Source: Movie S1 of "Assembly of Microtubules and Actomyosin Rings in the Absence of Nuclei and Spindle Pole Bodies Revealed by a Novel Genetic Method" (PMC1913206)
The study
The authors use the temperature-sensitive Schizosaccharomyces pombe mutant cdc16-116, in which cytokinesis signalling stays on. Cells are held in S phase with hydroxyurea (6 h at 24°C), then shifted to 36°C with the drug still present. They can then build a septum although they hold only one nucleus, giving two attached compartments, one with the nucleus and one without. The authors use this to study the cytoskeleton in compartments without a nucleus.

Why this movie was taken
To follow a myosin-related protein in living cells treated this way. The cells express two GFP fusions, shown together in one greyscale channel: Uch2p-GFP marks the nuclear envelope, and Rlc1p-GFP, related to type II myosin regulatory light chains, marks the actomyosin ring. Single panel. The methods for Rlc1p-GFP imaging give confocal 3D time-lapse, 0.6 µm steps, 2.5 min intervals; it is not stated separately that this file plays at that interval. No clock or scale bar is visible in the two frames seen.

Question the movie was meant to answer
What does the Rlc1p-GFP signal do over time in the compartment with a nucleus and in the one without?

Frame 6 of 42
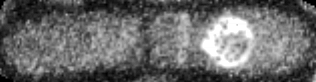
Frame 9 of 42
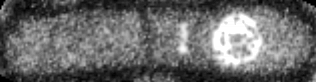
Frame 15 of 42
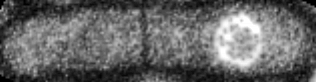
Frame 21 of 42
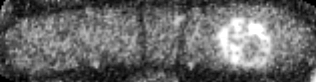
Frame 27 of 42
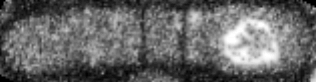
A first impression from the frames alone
Two compartments separated by a septum begin gathering myosin almost together, just after the previous ring dissolves. Seen: the first ring is no longer distinct at frame 15. Cortical Rlc1p appears in the anucleate compartment from about frame 17 and beside the new septum on the nucleated side from about frame 18. The anucleate side shows no stable cortical pair during the first ring's life. Inference: either the first septum is not fully sealed and myosin or a diffusible factor released by the closed ring reaches both sides, or both cytoplasms run on a timer inherited at septation. If a ring can compete for myosin across a septum, the first ring may have held back anucleate assembly. One cell could also show this by chance.

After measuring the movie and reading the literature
Near-simultaneous rings in two compartments are probably coincidence
In one of two fission yeast cells, a compartment without a nucleus and its nucleated neighbour began collecting myosin within roughly 0-17 minutes of each other after an earlier ring closed, but the second cell did not show this pairing, so shared timing across the wall is not supported.

Fission yeast normally builds one contractile ring per division. In this mutant the signal to divide stays on, so a cell with one nucleus can wall itself into compartments and keep making rings. The first reader saw a compartment without a nucleus and the nucleated one begin gathering myosin just after an earlier ring closed, and proposed a leak, a shared timer or competition across the wall.

None of those causes can be tested directly here: this septum was never bleached, and cytoplasmic brightness shows no change even beside the closing ring. Only timing can be compared, in two cells.

In the first cell, the earlier ring collapses between frames 10 and 15. Myosin spots at opposite edges of the anucleate compartment exceed all control positions from about frame 17, whichever smoothing is used. The nucleated side is less certain: weak broad signal at frames 16-18, and a clear peak only at 22-24. The gap is thus 0-17 minutes. The closing ring had also just built another septum, so two walls and a middle compartment separate the sites.

In the second cell, the anucleate spots exceed controls from frame 38-43 while the nucleated ring is still closing; it disappears at frame 46. No new nucleated ring is detected by frame 55. An earlier ring there faded by about frame 20 without any clear anucleate response until about frame 38. So near-simultaneous starts occur in one of two cells, and a start after the ring is gone also in one of two.

Some evidence runs the other way. In both cells the anucleate start lies within about eight frames of the end of a nucleated constriction. The second movie stops nine frames after its ring vanishes, so a later nucleated ring may be missed. The overlap in the second cell is with a narrowing ring; signal during a nearly full-width ring stays below the highest control value, so competition is disfavoured, not disproved.

The paper reports that 404 of 408 completed septa blocked exchange (example in Fig. 2). It shows this cell in Figure 4b, with the anucleate ring at 40 minutes, and says some such rings follow an additional septum next door. It does not mention the nearby start of the next nucleated ring. Repeated rings when septation signalling persists are also known in another mutant.

The best reading, by inference, is independent assembly with a coincidence in one cell. A loosely shared clock remains possible; paired onset times from many cells would be needed to find it.

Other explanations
1. Shared or loosely coupled clock inherited at septation (about 20%). For: near-synchrony in 1 of 2 cells; anucleate start near the end of nucleated constriction in 2 of 2. Against: no paired nucleated onset in S2; time since separation cannot be measured in S1, where the first septum predates the movie.

2. Leak or released factor crossing to the anucleate side (about 7%). For: order in S1; 4 of 408 scored septa showed weak exchange. Against: 404 did not; two septa intervene; S2 order is reversed. Cytoplasmic brightness cannot decide: even the middle compartment beside the closing ring shows no detectable rise.

3. Nucleated ring holds back the anucleate one by competing for myosin (about 4%). Against: in S2 the pair appears while a bright ring is still present, though narrowing. Anucleate signal during a nearly full-width ring (frames 32-34, p 0.004-0.008) is not clean evidence, since frames 26-27 reach p 0.016-0.020 and neither exceeds the highest control value. The reader's strict refutation criterion is therefore not met.

4. Noise, drift or display artefact (about 4%). Against: the S1 pair stays above all controls for 26 smoothed frames. The nucleated onset frame, however, is uncertain.

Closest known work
Nearest, opened: PMC1913206 (source): same cell, same order (anucleate ring after the additional septum); it does not discuss near-synchrony with the next nucleated ring. PMC2213707 (opened, passages only): nuc2-663 keeps septation signalling on after septation and makes further rings, some close to or misoriented with the previous site; cdc16-116 septates in S-phase arrest. It resembles the repeated nucleated ring; no anucleate timing in the passages read. Not opened, abstracts only: PMC5863765 (ring placement without spatial cues), PMC3708865 and PMC4526654 (septation network models). Searches returned no paper on coordinated onset across a septum, but cover only openly licensed titles and abstracts. Left as new: one unreplicated coincidence of onsets.

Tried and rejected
Anucleate pair earlier in S1: nothing in frames 1-12; a faint lower-edge spot at 7-9 did not persist. Cytoplasmic brightness as a readout of released myosin: too insensitive. S3: too short, and no anucleate ring seen in the septated cell on enlargement. S2 onset at frames 32-34: below the highest control value. My first estimate of a 2.5-5 min gap in S1: withdrawn after the position scan, now 0-17 min.

